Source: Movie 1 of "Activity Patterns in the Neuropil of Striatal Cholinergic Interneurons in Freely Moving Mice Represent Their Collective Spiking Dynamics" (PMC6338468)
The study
The authors image calcium in cholinergic interneurons (CINs) of the dorsal striatum in freely moving mice with a head-mounted microendoscope, then use patch-clamp recording and imaging in brain slices to ask what the fluorescence signals represent.

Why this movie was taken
It shows the basic in vivo recording. ChAT-IRES-Cre mice were injected in the dorsolateral striatum with a Cre-dependent AAV, so that only CINs express the calcium sensor GCaMP6s (brighter when calcium rises), in cell bodies and in their processes (neuropil). A 1 mm GRIN lens was implanted above the area. This is one-photon, wide-field imaging with a large depth of field, so out-of-focus light is included. There is one image panel, in an orange-brown colour scale that the paper does not explain. The text below it (Event 1, Event 3) marks separate excerpts; the caption says there are three. Field about 600 × 900 µm; acquired at 10 frames/s and, per the caption, shown in real time. No clock or scale bar is visible in the frames supplied.

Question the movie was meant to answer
How does fluorescence in CIN cell bodies and the surrounding neuropil vary over space and time in a freely moving mouse?

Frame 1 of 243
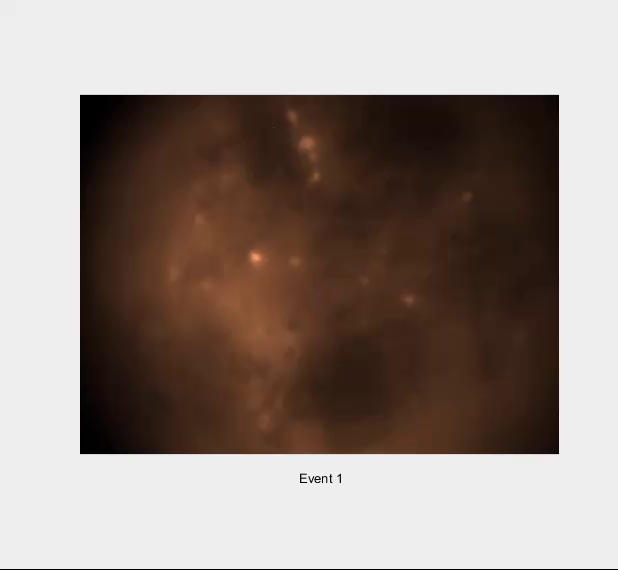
The cholinergic interneurons (CINs) of the dorsolateral striatum make up only a percent or two of its neurons, yet each spreads a very dense axonal arbor that releases acetylcholine onto projection neurons, other interneurons and dopamine terminals. Other work shows that they fire by themselves at a few spikes per second, driven by pacemaker currents, and that thalamic and cortical inputs can synchronise them into bursts and pauses. Because only CINs express GCaMP6s here, both the compact spots and the haze should come from them: about a dozen probable cell bodies, sparsely scattered, lie in a diffuse glow of overlapping dendrites, axons and out-of-focus somata. The recording asks whether calcium rises cell by cell or across the shared neuropil, and so what each signal reports.

At this moment one soma near the centre of the field clearly outshines the others, while most are only slightly brighter than the neuropil around them. That soma may be holding high calcium, but it could equally express more sensor or lie nearer focus; one frame cannot tell. The neuropil glow is patchy, strongest beside and below that cell. The dark areas are probably blood vessels, fibre bundles or poorly infected tissue. This is the baseline for later changes.

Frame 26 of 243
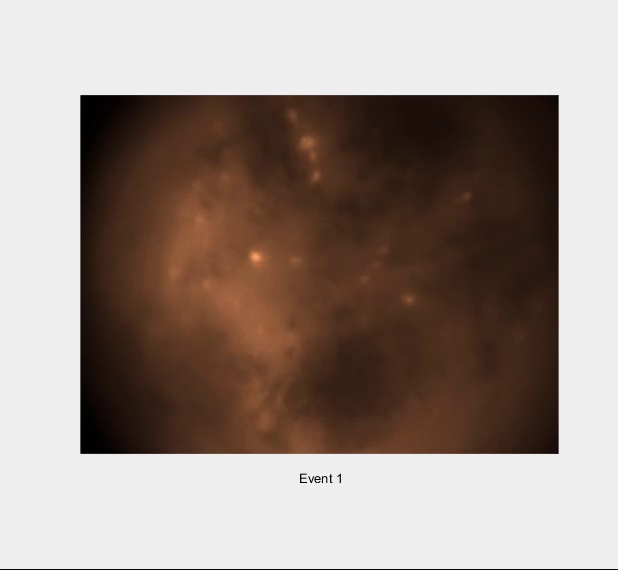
The CIN network is quiet at first, then calcium starts rising in the shared neuropil rather than in any one cell. For about 1.7 s neither the somata nor the haze changes, although these first frames are heavily compressed and could hide small events. The haze then climbs for the rest of the interval, by roughly a tenth on the far side, 15% below the brightest soma and over 20% in the outer haze beside it. That soma barely changes and so stands out less, and the faint neighbours gain little until the very end. A broad rise with no leading soma would fit many CINs firing more nearly together, their overlapping dendrites and axons summing in the out-of-focus light. The picture sharpens over the same period, so clearer faint cells alone are not evidence of firing, but sharpening would not raise the broad haze.

The bright soma's steadiness argues against its being caught in a brief transient at the start, since GCaMP6s signals usually fade within a second or two. High sensor expression, good focus or sustained calcium from tonic firing remain possible.

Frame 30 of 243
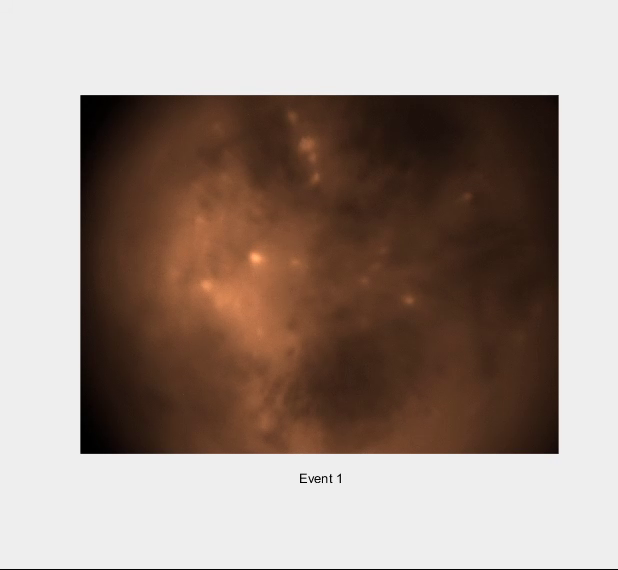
The neuropil rise is gathering pace: over about 0.4 s, calcium climbs steadily in the CIN processes around and below the bright soma, by about a fifth, and one cell body joins in. That neighbour, barely above the haze at first, stands out clearly by the middle of the interval and keeps brightening, along with the neuropil beside it. Because it outgrows its surroundings, it is probably firing extra spikes that open its own voltage-gated calcium channels. The bright soma gains nothing beyond the overlying haze.

The response is graded rather than confined: the far-side haze also rises, but by only about 7–10%, while the chain of cells near the upper edge and the scattered far-side somata hold nearly level. Such uneven gains argue against a change of illumination or a tissue-wide focus shift. The haze was rising for several tenths of a second before this soma stood out, so one cell is unlikely to be its source. More likely, the processes of several CINs, some out of view, share a thalamic or cortical drive, though inputs and acetylcholine release are not seen here.

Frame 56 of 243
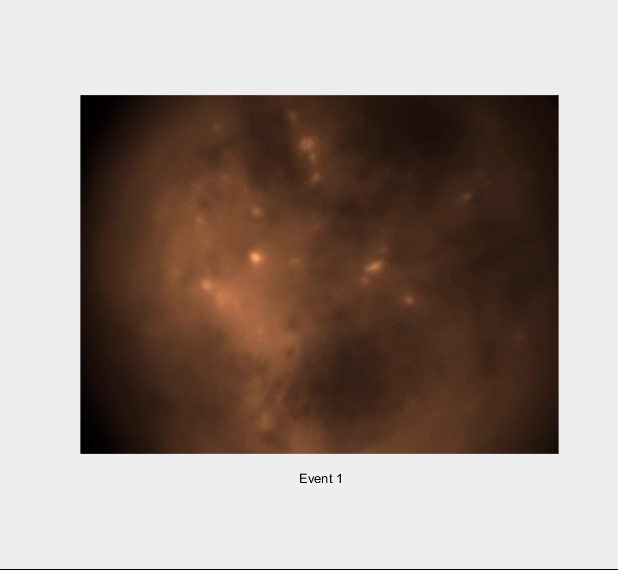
The burst of CIN activity peaks and begins to subside, and two more cell bodies respond on their own schedules. Neuropil calcium climbs a little further, stays high for about a second, then falls below its level at the start of the interval; the far-side haze rises and falls too. A soma hidden in the haze just above the bright soma appears within the first half second. Shortly after, an elongated soma on the far side brightens several-fold over about 0.8 s. The far side therefore holds responsive CINs too, although the chain near the upper edge still barely changes.

Both late cells remain visible as the haze fades, so they are not simply reflecting its glow. Their lag fits a drive shared by many CINs, with each soma passing detection only once its own spikes accumulate enough calcium. Thin processes, with more membrane per volume, may also load and clear faster than somata. The slow decline probably combines less spiking, calcium extrusion and slow GCaMP6s unbinding, so it does not establish a pause in firing.

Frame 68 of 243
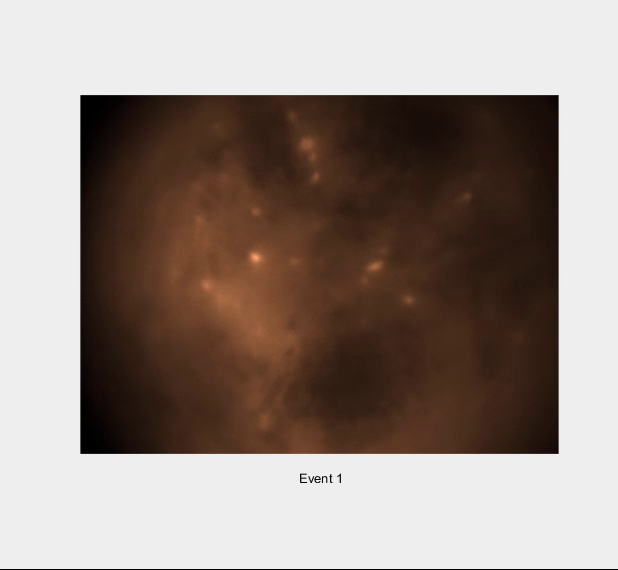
The shared activity keeps winding down: over about a second, calcium in the CIN processes falls gradually across the field, most beside and below the bright soma, with no new rise. The neighbouring soma that joined early dims too. The late cell just above the bright soma loses light with the haze but stays distinct, and the elongated soma on the far side fades only slightly, so both late responders are still holding extra calcium of their own. The bright soma and the chain near the upper edge hold nearly steady against their surroundings and stay sharp, which argues against bleaching or defocus as the cause.

A decline this gradual probably means that the extra spikes have become fewer while pumps and exchangers remove calcium and GCaMP6s slowly releases it. Asynchronous pacemaking may continue underneath, with too little summed calcium to light the neuropil. The bright soma's constancy through the whole rise and fall now favours a high resting signal, from strong expression, good focus or tonic calcium, over participation in this event.

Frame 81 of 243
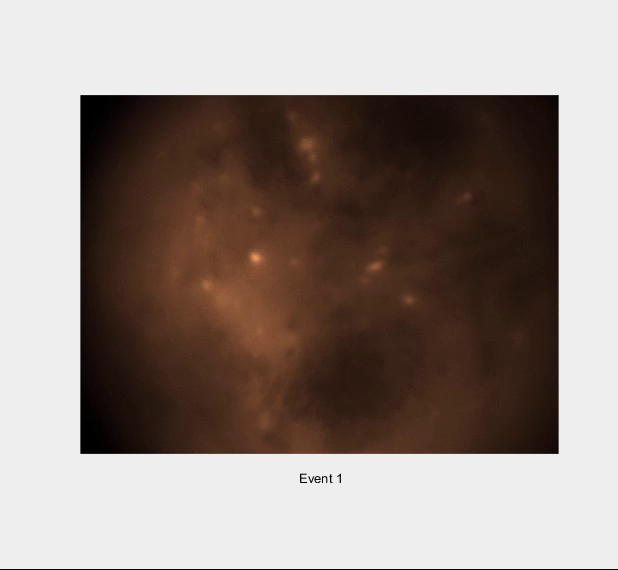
The shared CIN signal settles back to about the level it had before the burst, with no new burst. Over about 1.3 s, neuropil calcium declines slowly and steadily by roughly 7%, around and below the bright soma and in the surrounding haze. The elongated far-side soma and the early-responding neighbour also dim but remain far above their starting levels, while the bright soma and the chain near the upper edge stay nearly constant. These two cell bodies therefore outlast the regional signal in which they took part.

The haze has now been falling for more than three seconds. A single brief GCaMP6s transient usually loses much of its signal within that time, so the extra firing probably tapered off or lost synchrony across cells rather than stopping at once. Prolonged calcium clearance after a large load could give the same tail. The neuropil still reports a regional sum, while the lingering somata show that it does not predict calcium in every cell body. A brief pause in spiking could be hidden within this slow decline.

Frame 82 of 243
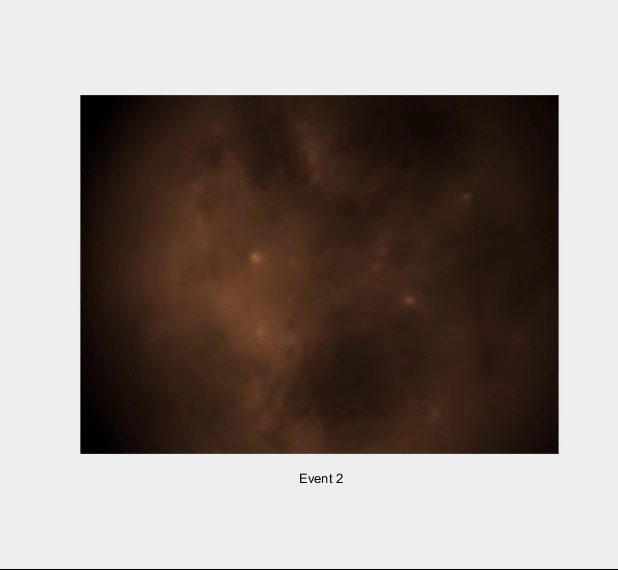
The CIN network is now seen in a separate excerpt (Event 2) after an unknown gap, so the sudden dimming is not calcium clearance in a tenth of a second. This second snapshot shows a quieter state: neuropil calcium is probably lower across much of the field, the early-responding neighbour has merged into the haze, and the elongated far-side soma and the chain near the upper edge have nearly vanished. Yet another far-side soma stays about as bright, and a faint spot appears farther down that side.

Such selective differences argue against a uniform change in illumination or scaling, although a focus shift and a soft first frame after the cut could hide some cells. The chain's steadiness in Event 1 may therefore have reflected sustained calcium, with lower tonic firing now. The bright soma also looks dimmer, which weakens the earlier idea that expression and focus alone set its signal. This is the new baseline.

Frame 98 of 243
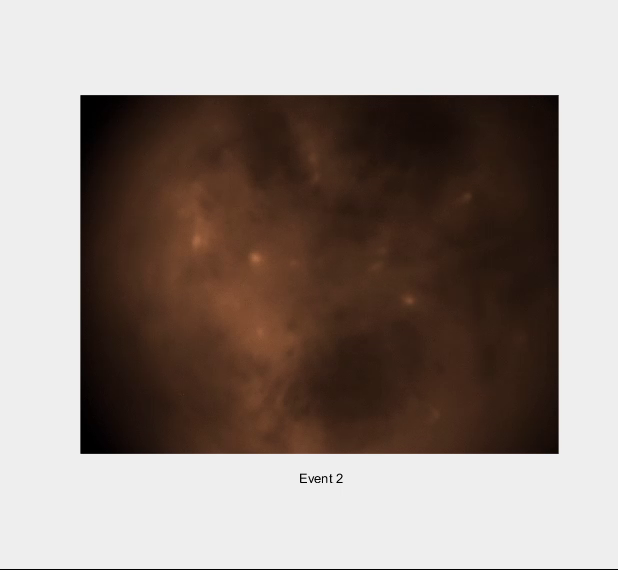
A new burst of CIN activity breaks out after about 1.3 s of quiet, and this time a cell body and the shared neuropil light up together. The somata and haze stay nearly flat at first, so the dim state after the cut was a real low baseline, though asynchronous pacemaking probably continued beneath it. Then, within about 0.3 s, a soma on the outer side of the bright soma, previously lost in the haze, appears abruptly. Neuropil calcium rises beside it, and more modestly down through the haze below the bright soma.

The abrupt onset fits a few closely spaced spikes opening voltage-gated calcium channels in that cell. Its own processes may supply the adjacent glow, but the wider rise more likely sums several CINs sharing an input. The bright soma and far-side somata change little, so participation is again selective. Unlike Event 1, neither signal clearly leads, so neuropil need not precede a visible soma.

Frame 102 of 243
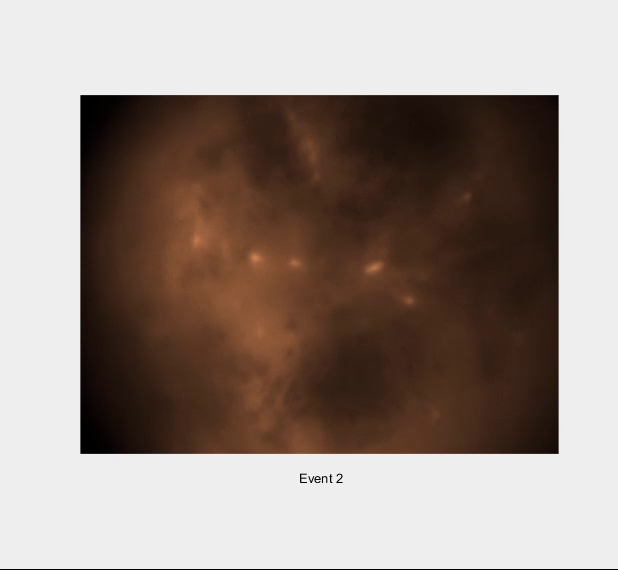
The CIN burst is recruiting more cells across the field, one after another, while calcium builds in the processes between them. The elongated far-side soma brightens steadily over about 0.4 s; apparently it is the cell that fired late in Event 1. A small soma between it and the bright soma stays faint for about 0.2 s, then rises abruptly. The outer soma that opened this event holds nearly level. Two other far-side somata barely brighten, so neither focus nor illumination explains the change.

The more distant elongated cell rises before the nearer small one, which argues against activity spreading from the outer soma cell to cell. A shared input reaching cells of differing excitability is more likely, though staggered spiking and slow GCaMP6s kinetics could also set these delays. The neuropil climbs more gradually and widely, nearly swallowing a soma in the haze below, as expected if it sums many CINs, some out of focus. The bright soma also takes part this time: its excess over the local haze grows by about a fifth, whereas a larger haze rise in Event 1 left that excess unchanged. It probably fired extra spikes too.

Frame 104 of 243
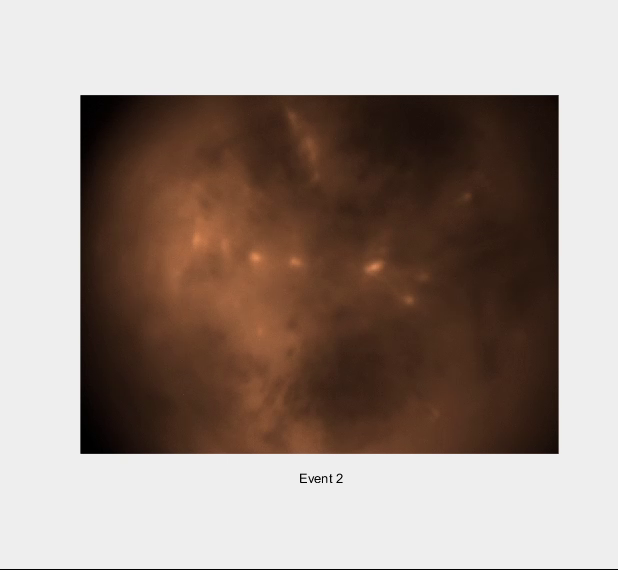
The CIN burst is still building, and calcium is climbing both through the shared neuropil and in a second set of cell bodies. Over 0.2 s the haze brightens step by step around the outer soma and down through the region below the bright soma. The elongated far-side soma gains by about a third and the small soma a little. A faint soma between the outer soma and the bright one strengthens, a dim spot appears beside the elongated cell, and the chain near the upper edge regains contrast, its topmost member roughly doubling. The outer soma that opened the event is already slipping back, and the bright soma and the other far-side somata hold nearly level.

The picture also sharpens slightly, so the faintest new spots are tentative recruits, but sharpening alone would neither raise the broad haze nor dim the outer soma. With the opener fading as the haze grows, the haze probably sums processes of many CINs, including some out of focus, as spikes accumulate under a common drive. The chain's return suggests that its dimness at the start of this excerpt partly reflected lower calcium, although focus may contribute.

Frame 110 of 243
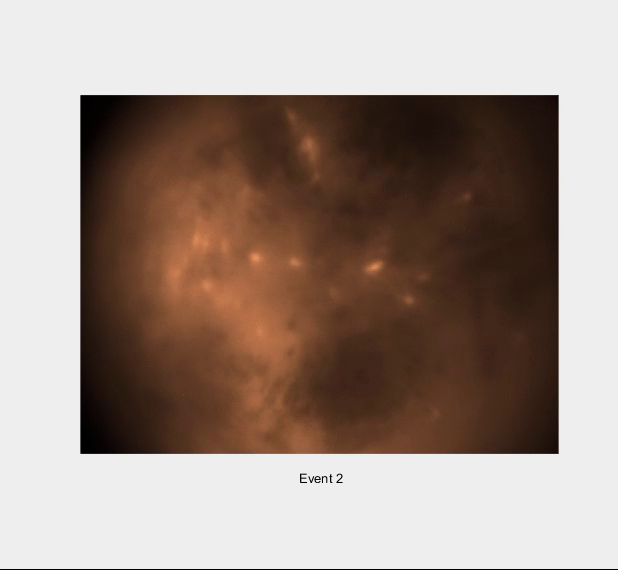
The CIN burst is still growing by late recruitment, while the cells that fired early have stopped gaining. Over 0.6 s, calcium keeps climbing in the neuropil around the outer soma and down through the haze below the bright soma. Within that already raised haze, a soma below the outer one emerges after about 0.3 s and stands out clearly 0.2 s later. By its position it is the neighbour that led the visible somata in Event 1; here it joins about a second after the opener. A second spot appears against the outer soma, either a neighbouring cell or a proximal dendrite, and the chain near the upper edge brightens, now a more convincing participant.

That the same cell can be early in one event and late in another argues against a fixed firing order, and so against excitability alone setting who leads; which inputs arrive first may differ between events. Meanwhile the small soma and the elongated far-side soma level off or dim slightly, so the rising haze cannot be just their calcium. It probably sums staggered spiking in many CINs, some out of focus, although the input itself remains unseen.

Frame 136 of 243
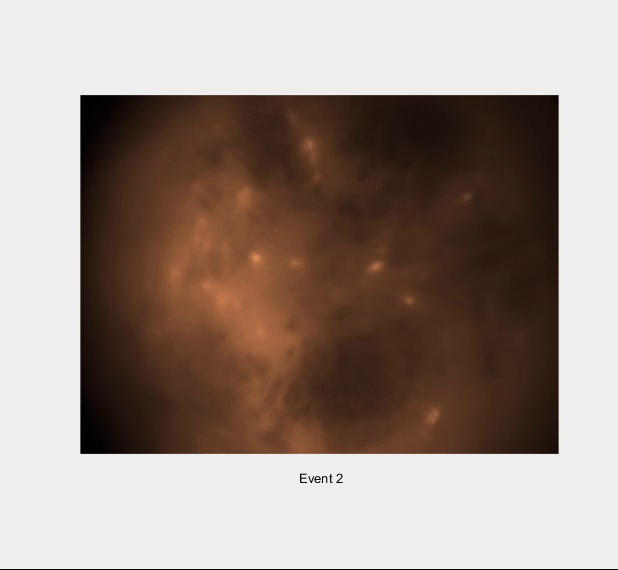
The CIN burst peaks in the shared neuropil and then subsides, but some cell bodies keep to their own timing. Calcium in the haze below the bright soma climbs for about another 1.2 s and is highest in a diffuse patch that could be dense processes or an out-of-focus soma. Over the next 1.3 s it falls across the region. The outer soma that opened the event fades throughout. A soma farther out in the haze brightens, peaks about half a second before the neuropil below and fades in turn, while the upper chain and the small soma dim later.

Against this decline, the far-side cell glimpsed earlier as a faint spot, well away from the haze, starts to brighten as the neuropil peaks, rises for about a second and stays bright. Another soma, well above the bright one and distinct from Event 1's late cell, emerges near the peak and persists. Rising calcium in one cell while the regional signal falls is strong evidence that neuropil and individual somata can diverge. That far-side cell probably fired late, from a delayed input or its own pacemaking. The falling haze probably reflects fewer or less synchronous spikes plus slow calcium clearance and sensor decay, so it does not demonstrate a pause.

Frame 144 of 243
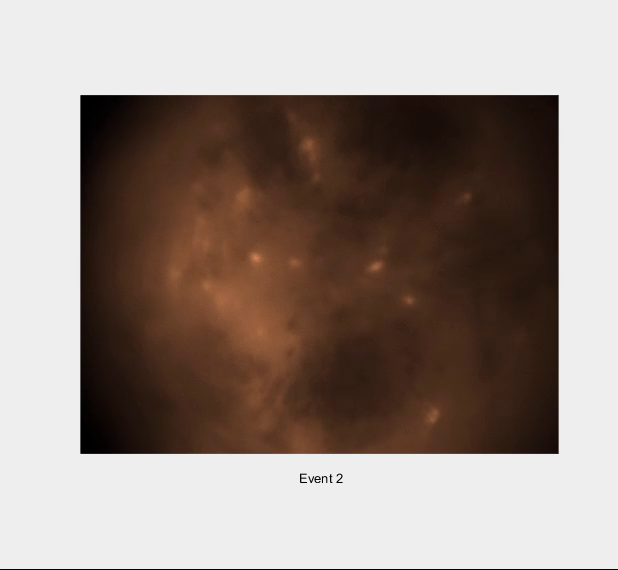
The shared CIN activity keeps subsiding: over 0.8 s, calcium falls smoothly in the processes around and below the bright soma, with no new recruit. The diffuse patch that was highest at the peak loses the most, and the soma embedded in it sinks almost into the haze. The small soma, the elongated far-side soma and the upper chain dim only slightly. The bright soma barely changes and so stands out more, which makes defocus an unlikely cause of the fall.

The far-side cell that fired late loses a little signal too but remains distinct, so its calcium is outlasting the regional burst without any sign of a second rise. This slow, widespread decay resembles the end of Event 1. It probably reflects fewer or less coincident spikes across many CINs, smoothed by calcium extrusion and slow GCaMP6s unbinding. Pacemaking may well continue in these cells, since unsynchronised single spikes would add little to the summed neuropil signal.

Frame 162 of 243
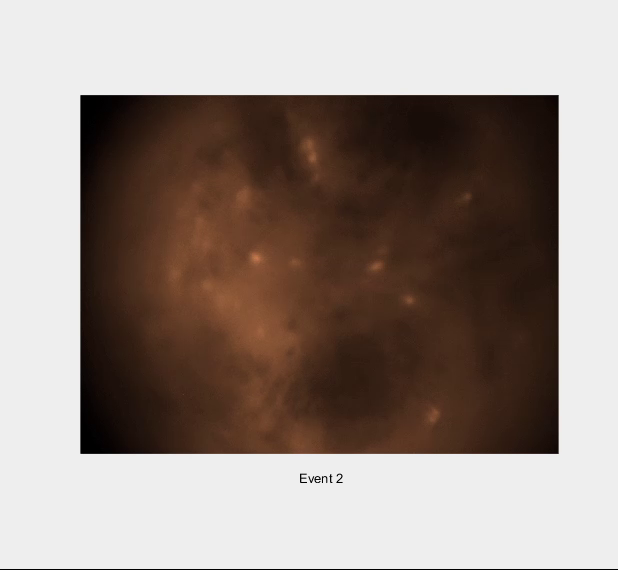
The CIN network first settles and then begins to rise again, with one cell firing alongside the neuropil. For about 1.2 s calcium in the processes around and below the bright soma falls, quickly and then more slowly, as expected when a summed burst gives way to unsynchronised pacemaking while the remaining calcium is cleared. The small soma and the elongated far-side soma dim a little, the late far-side cell fades slowly but stays visible, and the bright soma keeps its contrast.

In the last half second the haze turns upward across the field, by about 5% below the bright soma and over 10% in the upper outer haze. Within 0.1 s of that turn a spot in the upper chain, just below its previously brightest point, starts to brighten and more than doubles its contrast by the end. Its steep local gain probably reflects a few extra spikes in one soma or a proximal dendrite, while the wider haze suggests that other CINs, unresolved or out of focus, fired at about the same time. This small rise fits a weak new round of partly synchronous spiking. It is seen only at the end, and most other somata do not join.

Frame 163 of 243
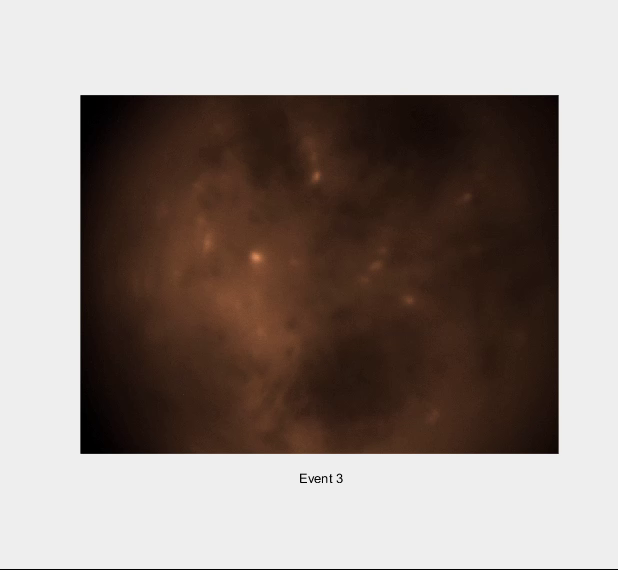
The CIN network is now seen in a third excerpt, after an unknown gap, so this is a new state rather than a change within 0.1 s. Neuropil calcium is probably lower across most of the field, yet a different set of somata stands out. The lowest cell of the upper chain is now its brightest while its neighbours have dimmed, and a soma in the outer haze beside the bright soma is distinct. The small soma, the elongated far-side soma and the late-firing far-side cell have faded, and the soma above the bright one is lost.

The bright soma is brighter despite the weaker haze, so overlying neuropil cannot explain its gain. Together with its dimness at the start of Event 2, this suggests that its calcium also varies, probably with firing rate, beyond any fixed effect of expression. A focus shift could contribute, since even a far-side soma that had been among the steadiest is dimmer, but it would have to sharpen some cells and blur others lying close beside them. The cut leaves the upper-chain and neuropil rise that ended Event 2 unresolved.

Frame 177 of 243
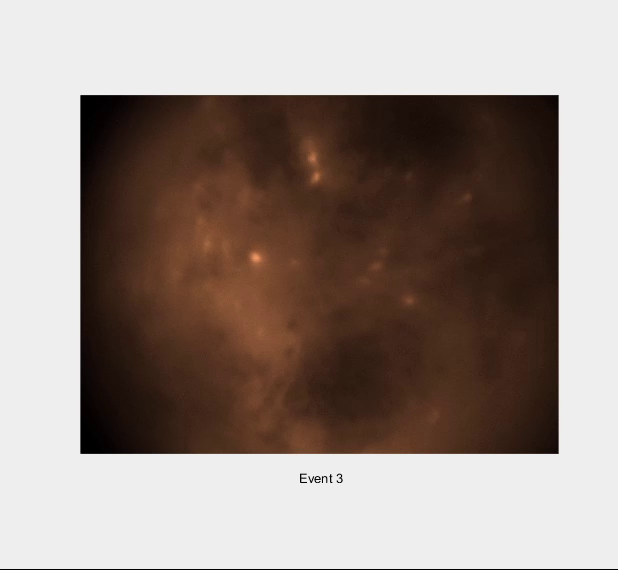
A third burst of CIN activity begins after about 0.7 s of quiet, with two cell bodies and the neuropil starting to rise within about 0.2 s of one another. In the upper chain, the cell just above the lowest one climbs from barely visible to match it within about 0.8 s. A faint soma between the outer-haze soma and the bright one emerges over about 0.2 s at the same time, although it lies well away from the chain. Neuropil calcium climbs in two steps across the whole field, by roughly 15–30%, and the far side gains at least as much as the region below the bright soma.

Such near-simultaneous starts in separated cells and across the field fit a shared input better than activity passed from cell to cell, though the input is unseen. The bright soma and the established far-side somata gain little, so visible somatic recruitment is again selective. The haze keeps rising and partly hides the new soma beside the bright one, probably because it sums processes of many CINs, including some out of focus. Fading somatic contrast there need not mean falling calcium.

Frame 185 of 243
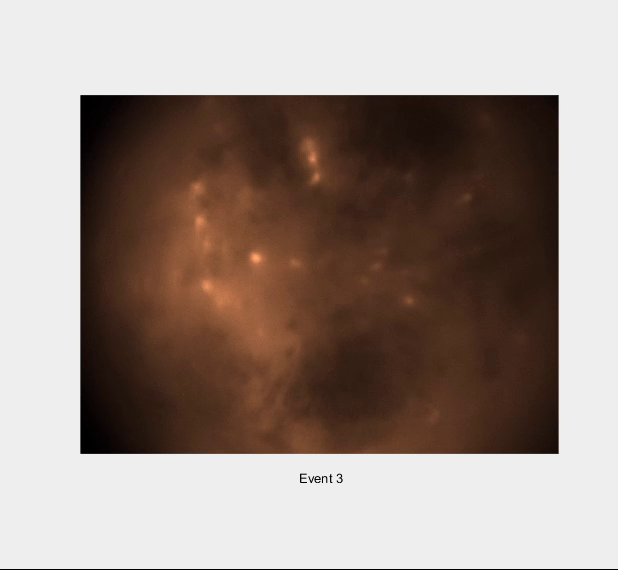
The third CIN burst is now recruiting cell bodies in quick succession on top of a still-rising neuropil signal. Within about 0.3 s the small soma just past the bright one, probably the cell that joined in Event 2, emerges, as does a soma at the upper end of the outer haze. Another in the lower outer haze starts faintly, then strengthens over about 0.8 s; by position it is the neighbour that was early in Event 1 and late in Event 2. A fourth, lying between those two outer cells, stays near the haze until it brightens abruptly at about 0.6 s.

Because this middle cell comes after neighbours on both sides, a simple wave along the row is unlikely. A shared input reaching cells of differing excitability fits better, with each soma appearing once its own spikes load enough calcium. Neuropil calcium climbs most around these outer cells, so some of that glow may be their own processes. The top of the upper chain also brightens, while its lowest cell and the far-side somata hold level or dim slightly, keeping recruitment selective and arguing against an illumination change.

